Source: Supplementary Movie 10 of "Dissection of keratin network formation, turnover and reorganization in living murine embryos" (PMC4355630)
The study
The authors made a knock-in mouse in which yellow fluorescent protein (YFP) is fused to the end of keratin 8 at its own gene, so the tagged protein replaces normal keratin 8. They use it to film the keratin cytoskeleton in living tissues and pre-implantation embryos.

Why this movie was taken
It follows keratin 8 through cell divisions in a living, free-floating Krt8-YFP embryo (homozygous, according to the legend of a related movie), imaged from the compacted morula to the blastocyst stage. No drug or injury is applied. There is one panel and one marker, Krt8-YFP, shown in inverted grey: darker means more fluorescence. Frames are confocal maximum projections of 1 µm steps through about half the embryo's depth. The triangle and asterisk label cells that divide; numbered versions probably mark their daughters, though the legend does not explain the numbers. Images are 15 min apart; the printed clock runs from 00:00 to 13:30 h. Scale bar 10 µm.

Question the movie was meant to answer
What happens, if anything, to the amount, form and location of keratin 8 in embryo cells before, during and after division?

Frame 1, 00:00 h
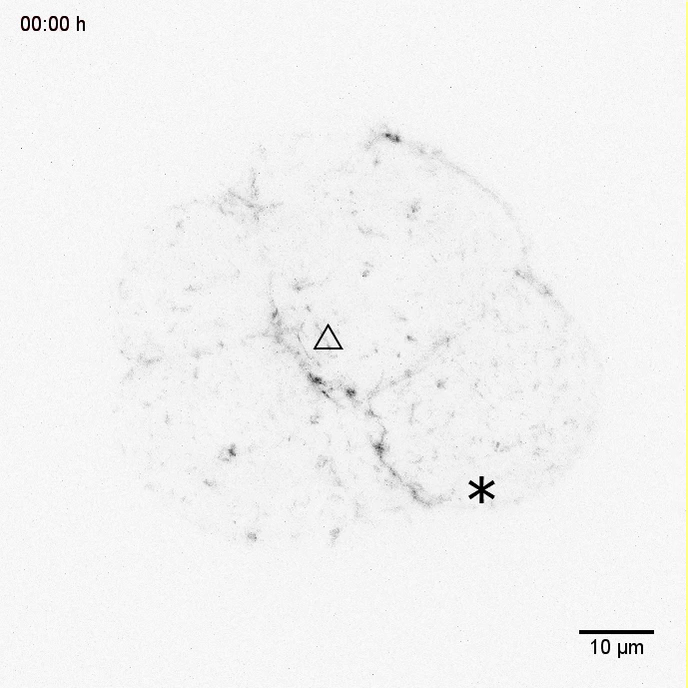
The outer cells of this compacted morula are just beginning to build a keratin cytoskeleton. Keratin 8 is a type II keratin that polymerises only with a type I partner, in the early embryo mainly keratin 18. In mouse embryos these are among the first cytoplasmic intermediate filaments to form, and they become abundant in the trophectoderm, the outer epithelium that seals the embryo and pumps fluid to make the blastocyst cavity. There, filaments anchored at desmosomes link neighbouring cells mechanically.

At this stage the network is rudimentary. Krt8-YFP forms scattered specks and short fragments in the cytoplasm, with no continuous mesh. It is most concentrated along cell-cell contacts, especially the winding border beside the triangle and asterisk cells, where denser knots are joined by thin strands. These contacts are probably favoured sites for assembling or anchoring filaments, although overlapping membranes from two cells in the projection may add to the signal. Desmosomes are not labelled, so their involvement is a guess.

Neither marked cell is visibly dividing yet. In other epithelial cells, mitotic phosphorylation can break keratin filaments into granules and soluble subunits, while some cells keep filaments throughout. The movie tests which happens here, as cells round up, divide and keep accumulating keratin.

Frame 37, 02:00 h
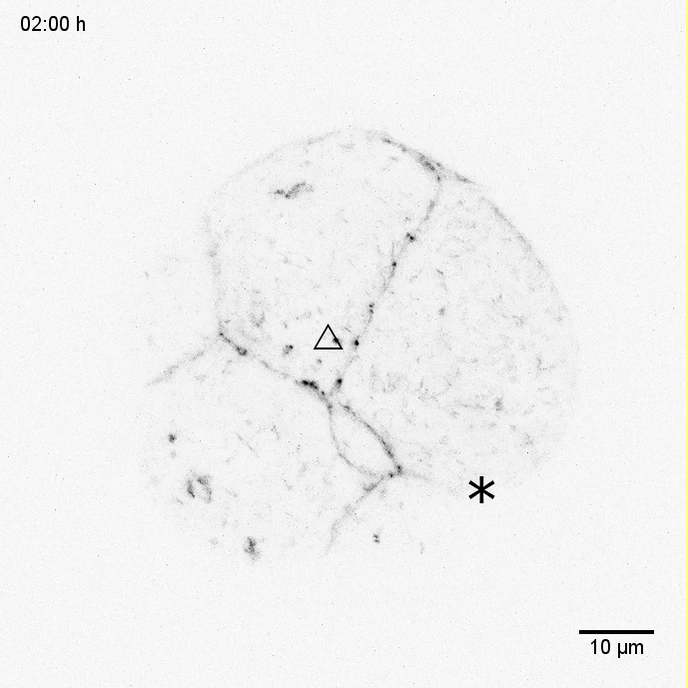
The outer cells are concentrating keratin at their shared borders while the cytoplasmic network stays fragmentary. The loose, tangled Krt8-YFP along the contacts is still disordered at about 00:45 h, then resolves into thin, nearly continuous lines with compact dots, most clearly between the triangle cell and its neighbour on the asterisk side. Probably short filaments are being captured or nucleated at maturing adhesions, and cortical tension straightens the contacts. The free-floating embryo also appears to turn, however, so some borders may look sharper simply because they are now seen edge-on.

From about 01:30 h, two keratin-lined borders enclose a small lens-shaped area between the larger cells. This could be a small exposed face of another cell or a gap between cells; without a membrane marker I cannot tell.

Neither marked cell shows a furrow. The asterisk-side cell retains many fine fragments, while the triangle cell also holds a few rounder granules. With a network this immature, granules alone are not evidence of mitotic disassembly.

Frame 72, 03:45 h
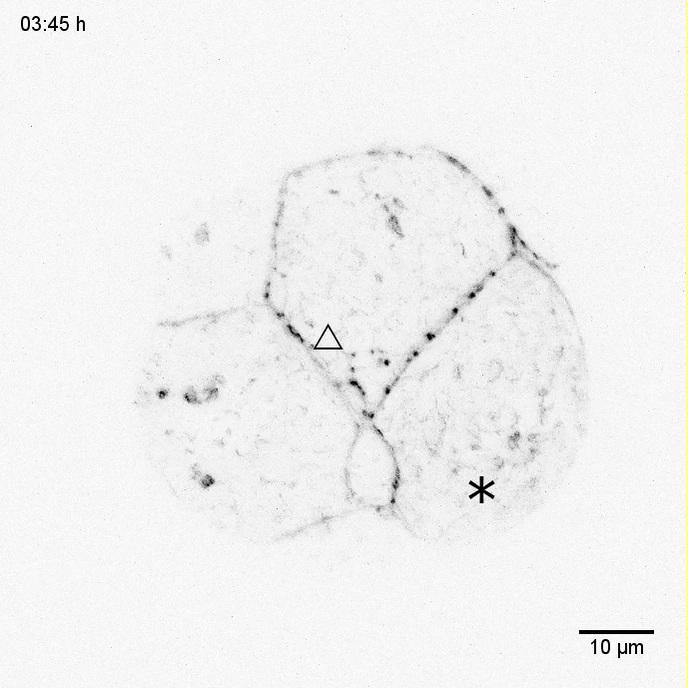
The outer cells are still loading keratin onto their contacts, now as discrete, lasting deposits. Along the triangle-asterisk border, Krt8-YFP dots become more numerous and prominent over successive time points, with a thin line joining them. By 03:45 h the triangle cell's other edges are beaded too. In other embryos of this mouse line, such border dots lie beside the desmosomal protein desmoglein 2 and carry desmoplakin [PMC7010626], so these are probably filaments gathering at maturing desmosomes, though no desmosome marker is present here and the embryo's continued turning brings some borders edge-on.

In the triangle cell, several granules stay near the corner where it meets its neighbours, and an elongated clump persists in the cytoplasm toward its far side; the rest holds only faint fragments. The asterisk cell carries more short threads, some coarser, and a looser cluster of granules appears in it by 03:45 h. This could reflect filament growth or bundling, or simply a different part of the cell coming into view. The clumps in the triangle cell and in the unmarked neighbour last through the interval, so they are probably stable aggregates rather than brief assembly intermediates.

Neither marked cell shows a furrow, and the triangle cell remains angular, so I see no clear mitotic rounding there.

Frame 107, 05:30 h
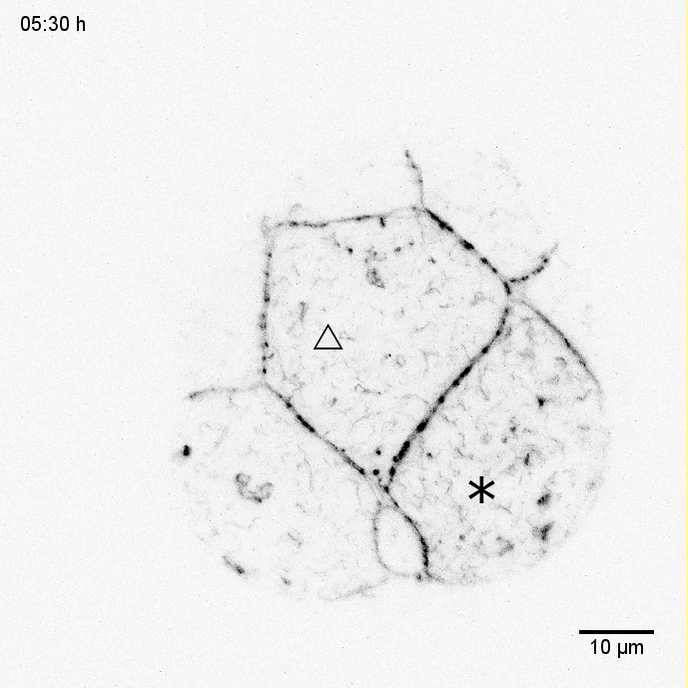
The outer cells are still adding keratin at their contacts and are now also filling the cytoplasm between them. Along the triangle-asterisk border, the separate Krt8-YFP dots of 03:45 h become closer and longer, and by 05:30 h the half nearest the lens-shaped area is an almost continuous thick line. Filaments are probably growing out from, and bundling between, fixed anchoring sites. Short curved threads also become denser in both marked cells, especially the asterisk cell, though without joining into a mesh, and compact granules and clumps multiply in the asterisk cell. Borders and cytoplasm gain signal together, and the embryo's projected signal rises by roughly half, so net synthesis explains this better than keratin simply moving to the edge; turning of the embryo, which brings new neighbour borders into view, may contribute.

The triangle cell's granules draw in toward its corner by about 05:00 h, and some may join the border there. Transport is possible, but turning could also shift them.

Both cells keep their filaments and show no furrow, so this is still the pre-division state.

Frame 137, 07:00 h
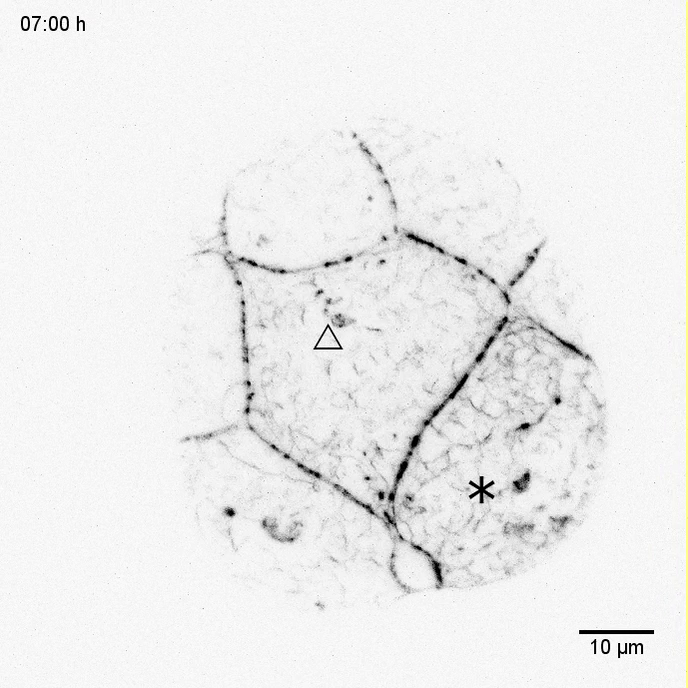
The asterisk cell is now starting to join its loose keratin pieces into a network. At 05:30 h it held mostly short, separate threads; from about 06:15 h they lengthen and meet, and by 07:00 h a loose mesh fans out from the corner beneath its contacts with the triangle cell and the next neighbour. Filaments probably elongate and join end to end, with the keratin-rich contacts perhaps anchoring them. The triangle cell gains fine fragments but no comparable mesh, so the outer cells are maturing at different rates. Their shared border is now almost continuously lined, and compact clumps persist in both cells, so network growth does not depend on using these up.

A keratin-poor neighbour beyond the triangle cell turns into view, and its border bows into the triangle cell. Rounding or higher tension in that neighbour could cause this, but so could the changing view. Neither marked cell has a furrow or has lost its filaments.

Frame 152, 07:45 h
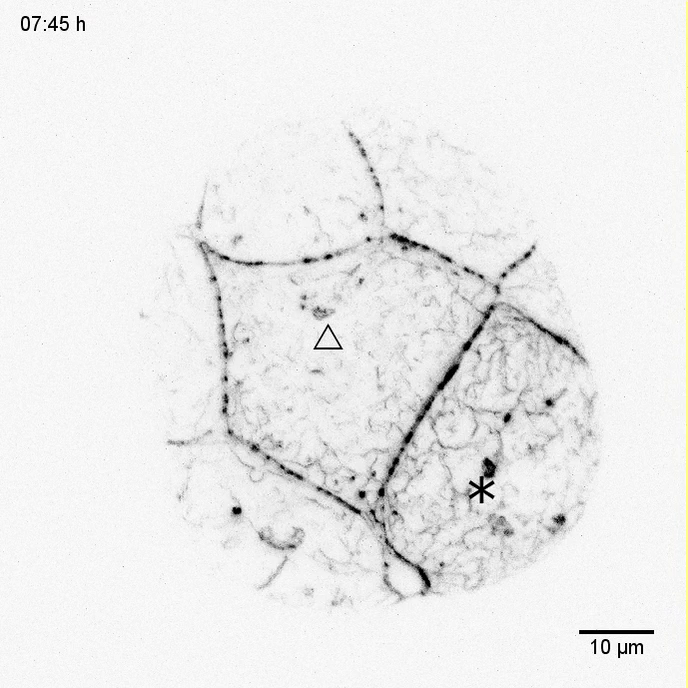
The asterisk cell is joining its filaments into a true mesh, spreading from the contacts into the cell interior. At 07:00 h most threads there were short with open ends. By 07:30 h longer ones run out from the triangle-cell border and meet, and by 07:45 h several enclose rounded loops a few micrometres wide. End-to-end joining, or filaments meeting side-on, would explain this better than new synthesis alone. Several threads start at or near dense deposits on the border, supporting the idea that contacts anchor or organise the network, though anchoring itself is not shown.

The clumps persist, and a thin strand links the large one to a nearby granule, so aggregates may be tied into the network rather than isolated stores. Their shift relative to the borders fits continued turning of the embryo.

The triangle cell lags: short curved threads gather near its edges and its corner with the asterisk cell, but its centre remains fragmentary. Neither marked cell shows a furrow or filament loss, so keratin is still being assembled ahead of division.

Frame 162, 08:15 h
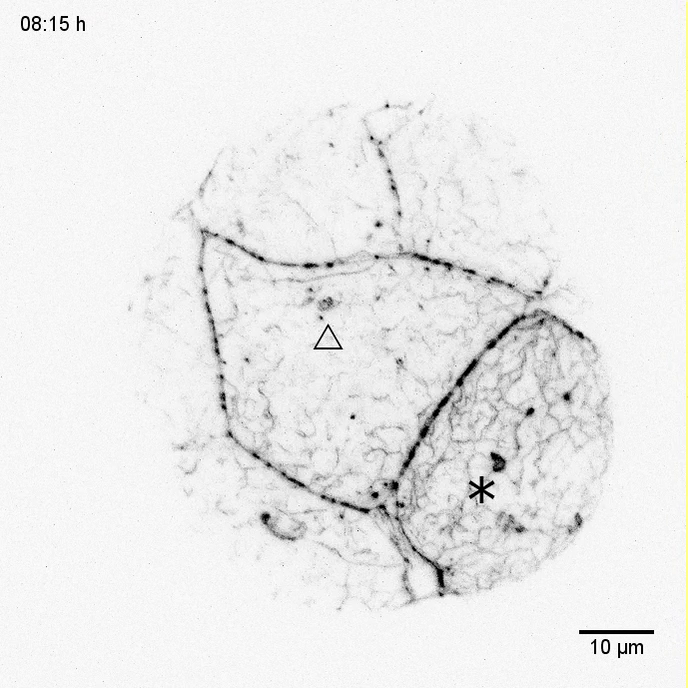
The asterisk cell is knitting its keratin into a finer, more continuous mesh. The large open loops of 07:45 h give way to smaller, linked ones by 08:15 h, and threads now reach from the triangle-cell border almost to the cell's far edge. New filaments or side branches probably subdivide the loops. Several threads run alongside the border near the lower corner, so some filaments may bundle at the contact before joining the interior mesh. The main clumps still persist.

The asterisk cell's angular upper corner becomes a smooth curve by 08:00 h and its border bows outward. Early mitotic rounding or rising cortical tension could do this, but so could the embryo's turning. If it is rounding, keratin has not disassembled with it.

The triangle cell has fewer fine specks centrally but clearer curved threads toward its lower side, perhaps because fragments are joining. A faint strand now parallels its upper border. Neither cell shows a furrow.

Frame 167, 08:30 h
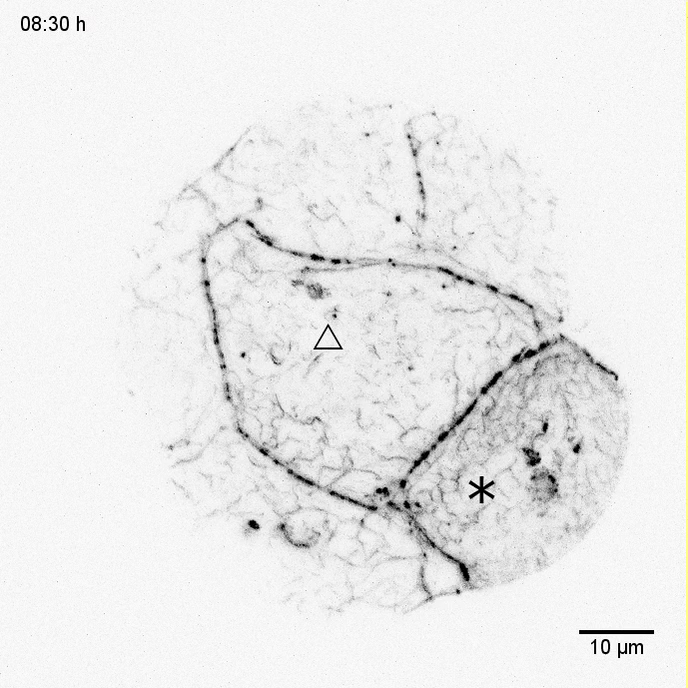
The asterisk cell has abruptly begun taking apart its interior keratin network, probably as it enters mitosis. Within 15 minutes, the looped mesh built over the preceding hour breaks into short, faint threads, while a diffuse Krt8-YFP haze fills the cytoplasm. Loss of filaments with a rise in haze points to keratin being released as soluble subunits or very small particles rather than degraded. Mitotic kinases phosphorylating keratins 8 and 18 could do this, as known from other epithelial cells. The haze stops at this cell's borders and the neighbours keep their threads, so the trigger is cell-specific.

Disassembly is selective: the dense border with the triangle cell remains, though somewhat more beaded, so contact keratin seems more resistant. The large clumps also persist and now lie closer together, perhaps released from the mesh or moved as the cytoplasm reorganises. The bulging outer surface makes mitotic rounding more likely, but there is no furrow and no chromosome marker to confirm the stage.

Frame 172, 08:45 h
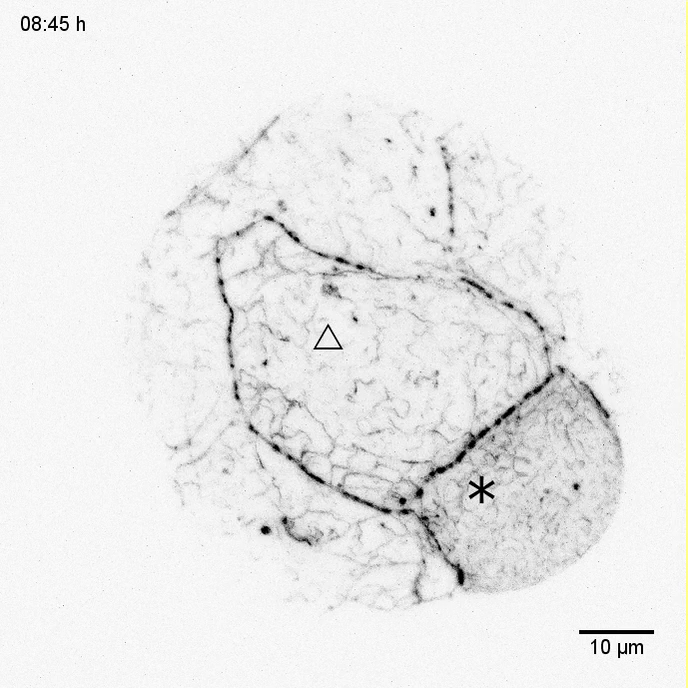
The asterisk cell is pushing keratin disassembly further, and even its long-lived clumps now seem to give way. The large aggregates that outlasted the mesh at 08:30 h are gone by 08:45 h, leaving one compact dot, while the diffuse Krt8-YFP haze becomes denser and more even. Comparable clumps survive in the triangle cell and the lower neighbour, so they probably dissolved into the soluble pool under a cell-specific mitotic signal. Turning or displacement beyond the imaged half could also remove them from view. The aggregates therefore look slower to dissolve than the mesh, rather than resistant as their persistence had suggested.

Disassembly is still incomplete: short threads remain, and the beaded contact lines hold, so the cell probably keeps its keratin-lined junctions while rounded. No furrow is visible.

The triangle cell is doing the opposite, joining threads into small loops along its lower border and corners, as expected of a cell still in interphase.

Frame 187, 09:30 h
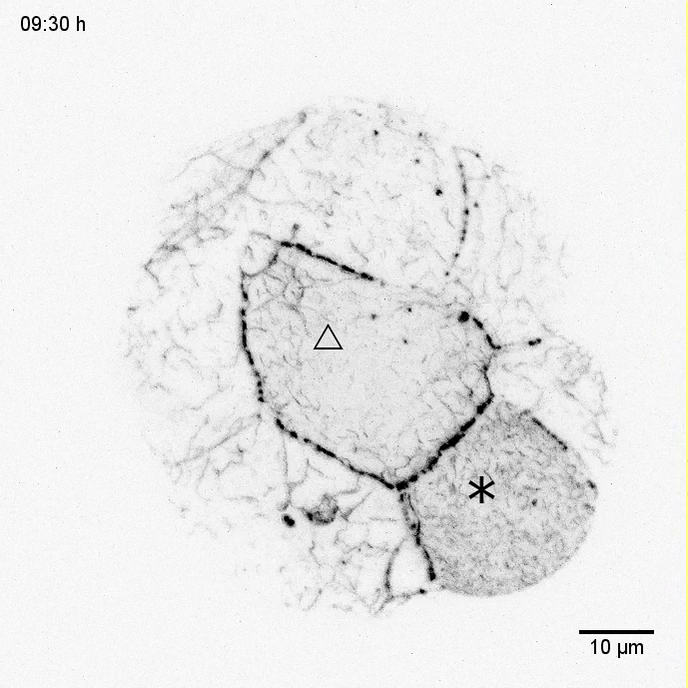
The triangle cell now begins dismantling its own keratin network, about an hour after the asterisk cell. Its interior threads thin by 09:15 h while loops persist along the lower border; by 09:30 h most of those loops are gone and an even Krt8-YFP haze fills the cytoplasm. Its large clump disappears too, supporting aggregate dissolution in the asterisk cell. A few loops and threads survive near corners and contacts, and the dense borders hold, so contact-associated keratin again looks most resistant. The haze, confined to this cell, makes mitotic entry likely.

The asterisk cell does not disassemble further. It keeps its haze but gains many short, evenly scattered threads from 09:15 h, perhaps partial repolymerisation or clustering of the released keratin. Nothing here reports kinase activity, and with no division yet visible the cell may still be in early mitosis. Both cells have shrunk by about a third in outline since 08:15 h, which fits rounding, though turning may contribute. The asterisk cell's total projected signal is nearly unchanged, so shrinkage accounts for much of its darker haze, and its keratin has been redistributed rather than lost.

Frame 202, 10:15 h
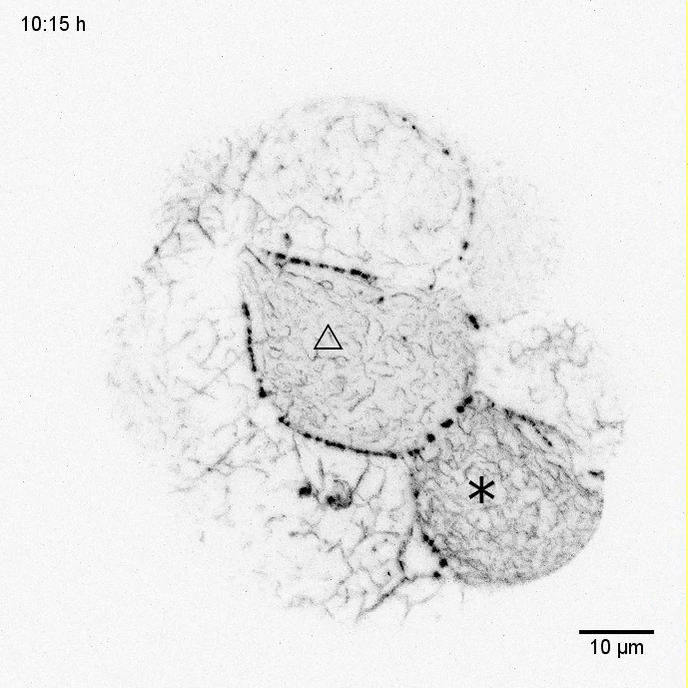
Both marked cells are rebuilding filaments within the keratin haze, while their shared contact loses its continuous lining. In the asterisk cell, the short threads of 09:30 h lengthen and curl into a denser tangle by 10:15 h, although its outline barely shrinks further, which favours repolymerisation over mere crowding. The triangle cell follows: its clear haze gains scattered fragments by 10:00 h and longer curved threads by 10:15 h. Apart from survivors near its edges and one corner, these arise through the interior rather than spreading from contacts as the first mesh did, so assembly probably starts at many dispersed sites. The haze does not fade meanwhile, so much keratin probably remains soluble. What permits regrowth is not shown; with no division visible, the cells may still be before anaphase, and these could be the fragmented filaments of a mitotic cell rather than a sign of mitotic exit.

Most of the triangle cell's angles smooth into curves, supporting mitotic rounding. Its border with the asterisk cell shortens and breaks into separate dots, qualifying my view that contact keratin resists: the strands between dots are lost, while dense, possibly desmosomal, sites persist. Neither cell shows a furrow, so regrowth appears to precede visible cytokinesis, unless the division plane is hidden.

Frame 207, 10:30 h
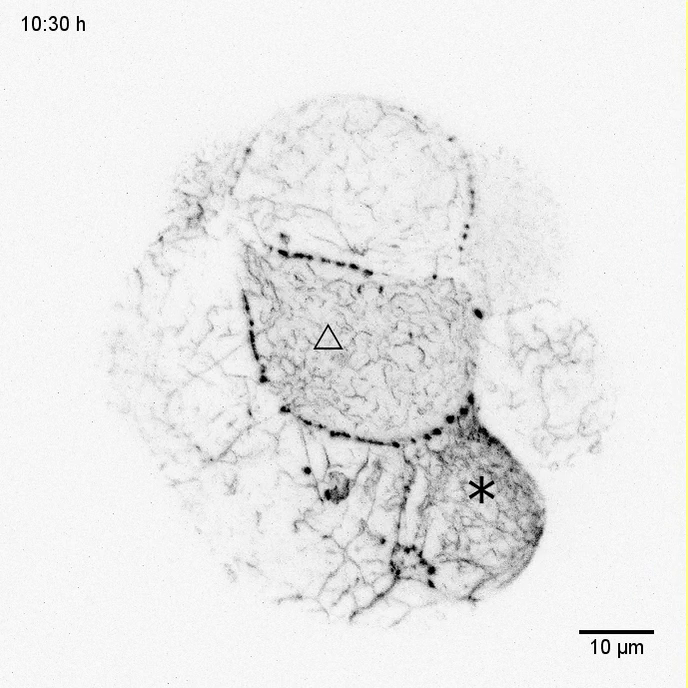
The asterisk cell is changing shape abruptly while its keratin regrows, probably as it divides. In 15 minutes its broad, rounded outer part draws in, cutting its outline by about a sixth and leaving a concave flank beside the triangle cell. Cytokinesis with the sister hidden beyond the imaged half would fit, but no furrow or second daughter is visible, and contraction or turning of the embryo could also shrink the profile. Its total projected Krt8-YFP stays nearly constant, so the same visible keratin is packed into less space.

That keratin is now uneven. Toward the lower neighbour the haze clears and longer threads begin to meet, consistent with soluble keratin returning to filaments. Signal is densest along the outer surface and in the narrow part near the triangle cell, through cortical assembly or simply because the retracting cell crowds keratin there and more of it overlaps in projection. The small keratin-poor, lens-shaped face between the asterisk cell and its lower neighbour also fills in, leaving a tight cluster of contact dots at its site, as if the surrounding contacts are being drawn together.

The triangle cell regrows more gradually: its scattered threads lengthen and curl, but the haze persists and it remains undivided. The dots on the shared border endure, so these contact sites survive even this sharp deformation.

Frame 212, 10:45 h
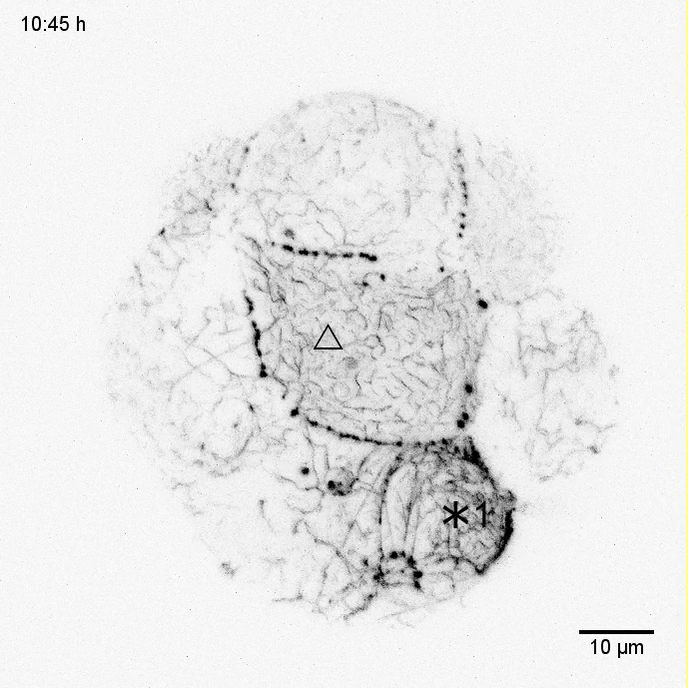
The asterisk cell has very probably divided: the authors now label it as daughter 1, though its sister is not identifiable, so the cleavage plane probably lies out of view. Its profile shrinks again by about a fifth, and coarser, connected filaments replace part of the haze within 15 minutes. Its projected signal stays close to the mother's, so soluble keratin is re-entering polymer rather than being lost; whether this daughter takes the larger share cannot be judged with the sister hidden. Krt8-YFP also condenses into a thick band along the outer edge, ending at a small protrusion. This could be cortical assembly, keratin gathered at the new sister contact, or a contracted surface seen edge-on.

The part of this daughter nearest the lower neighbour, inside their dotted border, is now spanned by long, nearly parallel filaments running from the triangle-cell border to the cluster of contact dots. Pulling by the shrinking daughter between anchored ends could align them, though tension is not measured. Several large dots now lie along the triangle cell's flank, clear of the daughter's tip, as if contacts slid or the tip withdrew.

The triangle cell's threads lengthen, some running parallel, while its haze holds steady; it shows no furrow.

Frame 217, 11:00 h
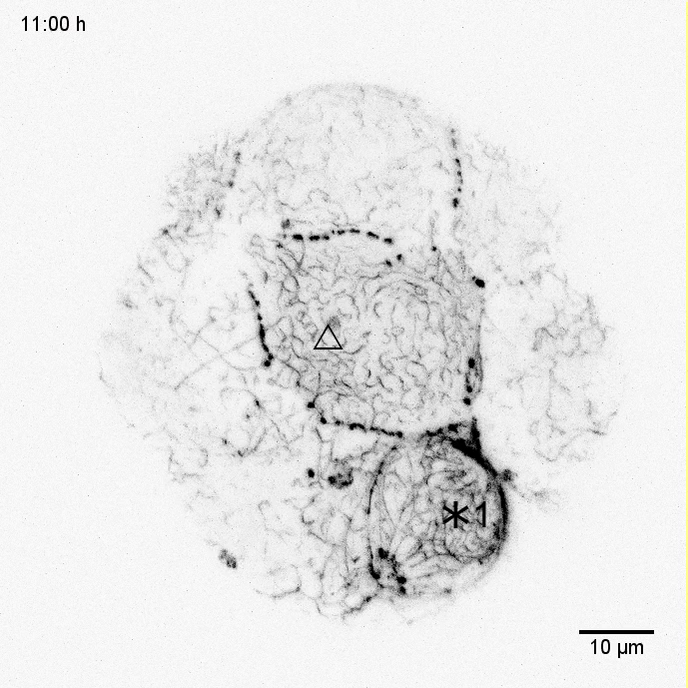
Daughter 1 is relaxing into a smoother, rounder shape and organising its recovered keratin, probably as its cortex settles after cytokinesis. Its pinched flank fills out within 15 minutes, and curved filaments now link through much of the interior, although its most compact part stays dense. Krt8-YFP forms a smooth, thick band along the outer flank, now continuous with a dense wedge at the triangle-cell corner. This may be bundling beneath the cortex or at a hidden sister contact, though edge-on overlap could exaggerate it.

The curved, dotted border facing the lower neighbour encloses both the long filaments and the tangled mesh in one cell. The long filaments still converge on the contact dots, which fits anchoring there.

The triangle cell's threads grow longer, denser and curlier, within a haze that is not yet clearing, and fine strands join several flank dots, so its contact lining may be starting to re-form. It shows no furrow.

